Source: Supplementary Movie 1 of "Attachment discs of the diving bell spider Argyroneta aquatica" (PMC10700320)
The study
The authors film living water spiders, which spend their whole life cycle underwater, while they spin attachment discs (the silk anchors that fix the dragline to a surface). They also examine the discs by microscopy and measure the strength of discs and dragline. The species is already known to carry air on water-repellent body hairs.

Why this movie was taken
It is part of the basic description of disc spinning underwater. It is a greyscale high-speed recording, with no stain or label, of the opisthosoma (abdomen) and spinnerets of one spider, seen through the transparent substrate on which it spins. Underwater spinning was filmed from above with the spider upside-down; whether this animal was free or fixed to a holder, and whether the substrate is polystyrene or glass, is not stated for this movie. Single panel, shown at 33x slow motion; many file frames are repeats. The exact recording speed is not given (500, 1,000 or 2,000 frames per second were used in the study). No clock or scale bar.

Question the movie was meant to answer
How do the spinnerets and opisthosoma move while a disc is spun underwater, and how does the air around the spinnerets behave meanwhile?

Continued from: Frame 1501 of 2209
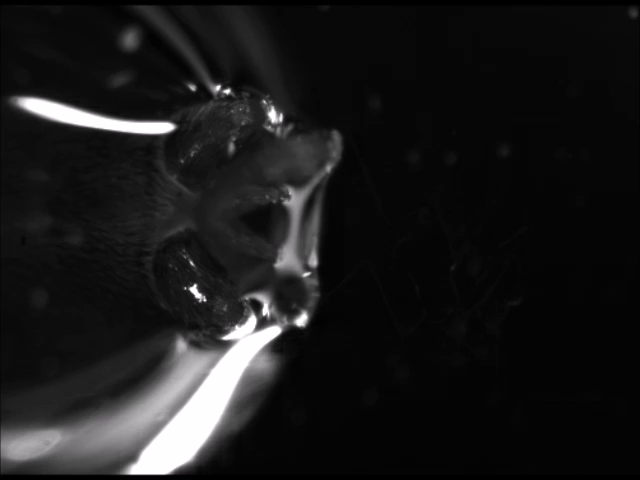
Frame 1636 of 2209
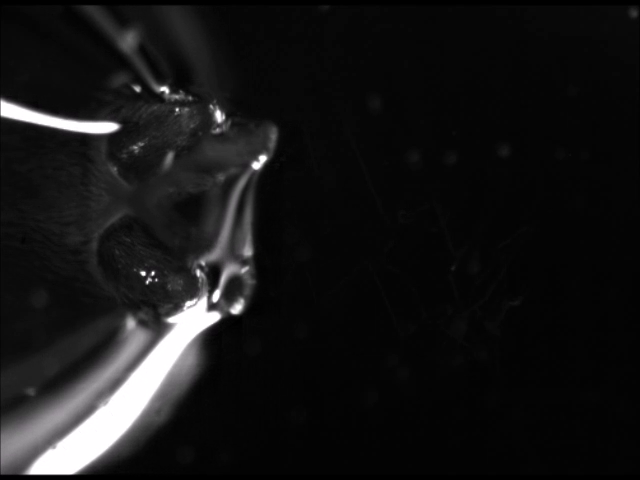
The spider runs another full cycle and starts the next, with its abdominal retreat concentrated at closure. Both large spinnerets swing inward while the rear corners withdraw quickly. The corners then almost stall as the spinnerets lie parallel and reopen, and withdraw quickly again as the next closure starts. Abdominal withdrawal can accompany opening too, as seen earlier, but this stop-and-go pattern would let each outward stroke work over nearly the same strip before the tip moves on.

One posterior spinneret's tip hardly moves while the large spinneret swings off it, so the long pale process beside it is probably mostly uncovered, not extended.

The film again alternates between fork and broader sheet. One flank's reflection splits at closure and rejoins; the other comes to meet the crescent at its large spinneret's end, suggesting continuous air, although reflections could merely overlap. No bubble detaches. The tangle and angled lines stay fixed, and newly vacated ground carries faint continuations on both sides, extending the two zigzags headward one stroke at a time. Each large spinneret therefore probably trails its own fibre, although its emergence from the spigots is not seen.

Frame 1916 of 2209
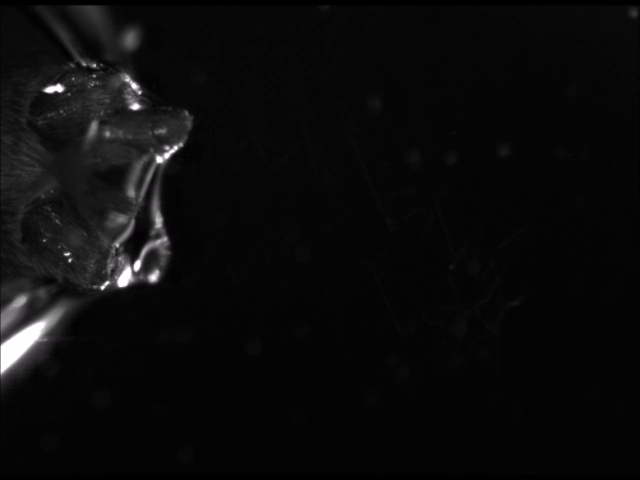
The spider finishes the closure it had begun, reopens its large spinnerets, then holds them spread while its tip first pauses and then withdraws steadily. The closing stroke is quick and carries the rear corners forward. The abdomen nearly stops through reopening and early hold; both corners then retreat together, with the large and posterior spinnerets changing their spacing little. Retreat therefore needs no stroke: the abdomen can pull the spread spinnerets along. In other spiders the tip moves off a finished disc drawing out dragline, so this could be the start of departure or just a longer pause between strokes.

The air film changes from a fork to a wider opening framing a median lobe. The strong flank reflection separates from the tip at closure, rejoins, then recedes, yet a smooth concave edge still links flank to rear lobe, suggesting tilt rather than lost air; no bubble detaches.

The uncovered ground carries two faint zigzags side by side, with corners closer together than before, matching the shorter steps between recent strokes. Late in the interval a thin straight thread emerges from behind one flank, pointing back toward the tangle, and shifts sideways as the spider moves. A free, taut thread would do this, probably a dragline, but its course to the animal is hidden.

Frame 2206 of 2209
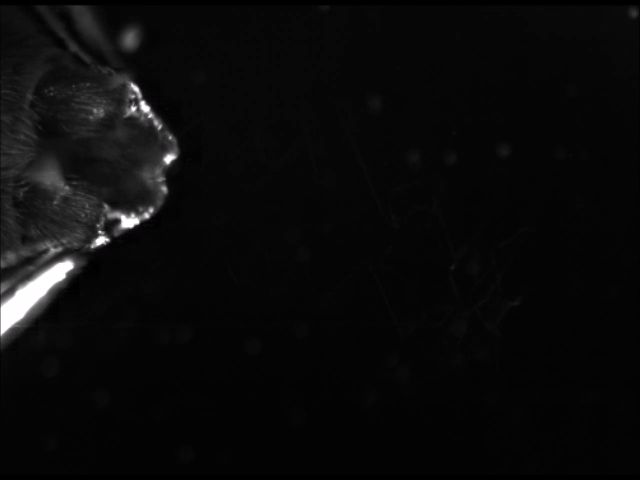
The spider gathers its rear spinnerets into a compact tip. At first the whole tip withdraws a little more and the large spinneret beside the strong flank reflection draws in. Forward retreat then nearly stops and the rear corners converge, fastest late on, covering the median lobe. The large pair narrows its spacing only modestly and never fully closes, so this is mainly folding of the probable posterior spinnerets, another sign that the pairs move separately. It could mark the end of a spinning bout.

The film's wide opening narrows, its branches merge into a forked septum, and the sheet then collapses into a beaded edge hugging the lobes, leaving a small pocket beside one large spinneret. The air surface apparently shortens as its supports meet; I see no bubble shed, though slow air loss cannot be excluded.

The tangle and zigzags stay fixed behind the tip, but the straight thread does not. It can now be followed from the tangle to the flank beside the spinnerets, and its far part swings first toward the abdomen, then back, while its end in the tangle stays put. It is therefore probably a taut dragline fixed at the tangle, perhaps held by a leg or running on to another part of the animal out of view. It does not lead visibly to the spinnerets.

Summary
The water spider combines spinneret strokes with abdominal movement inside an air layer, probably held by its water-repellent hairs. It starts with its spinnerets gathered (frame 1), then brings two large ones, probably the anterior lateral pair, into a working posture (by 281). From 331 to about 1749 they repeatedly spread and close, sometimes together, sometimes one leading or both sweeping sideways. The opisthosoma first swings from side to side, reversing near 545, 765, 945 and 1045 and making a last large swing just before 1200, by up to nearly two spinneret widths. It then mainly withdraws headward, stepwise with the strokes (1226–1636) and finally steadily with the spinnerets held spread (1916). By 2206 the rear spinnerets fold together.

Throughout, the air surface stretches between the spinnerets as they part and shortens as they close. Behind the tip, threads stay fixed on the substrate: a tangle where the side-to-side strokes were made, then two zigzags where the tip withdrew. A separate straight thread, probably dragline, swings about the tangle at the end (1916–2206). Silk leaving a spigot is never resolved. Frame numbers give order and relative duration, but no absolute time, because the recording speed is unknown.

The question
Largely for movement, partly for air. The large spinnerets spread and close (436, 1121, 1226) or move one at a time (556, 941), while the opisthosoma swings (701, 866, 1226) and withdraws (1376–1916) on partly independent timing. The zigzag threads were not visible when the abdomen covered that ground, and their corners lie near the points where the large spinnerets reversed, so individual strokes probably laid individual lengths of fibre. The air is answered qualitatively: it appears to stay with the spinnerets as a continuous, deformable film, drawn out on opening (1226) and shortened on closure (436, 2206), with no visible bubble loss. Unlabelled reflections cannot exclude slow loss or local wetting, or show whether air reaches the spigots or contacts the substrate.

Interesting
1. The probable posterior spinnerets stay spread while the large pair cycles (1376–1501) and fold while it remains partly open (2206). They may act as struts that hold an air chamber open. The independent movement is fairly certain; the function is a guess. Immobilising them while imaging the film from the side would test it.

2. The air surface along the abdomen kinks or splits when the tip bends and smooths again afterwards (866–941, 1021–1041). This could mean that hairs pin an air layer able to buckle reversibly. I am moderately sure, since tilt also alters reflections. Multi-angle lighting, or wetting the hairs locally, would test it.

3. Two zigzag threads, one per side, record the withdrawal (1376–2206). Inner corners fall within about half a spinneret width of where a large spinneret's end lay at successive closures, and outer corners within about one width of its spreads. The study's second movie, which tracks these spinnerets in another recording, draws the same paired zigzag. I am fairly confident that the fibres were laid in this bout; that they are piriform silk is likely but untested. The sideways swings would then build a dense disc centre and the withdrawal a sparse extension. Electron microscopy of the filmed disc would test this.

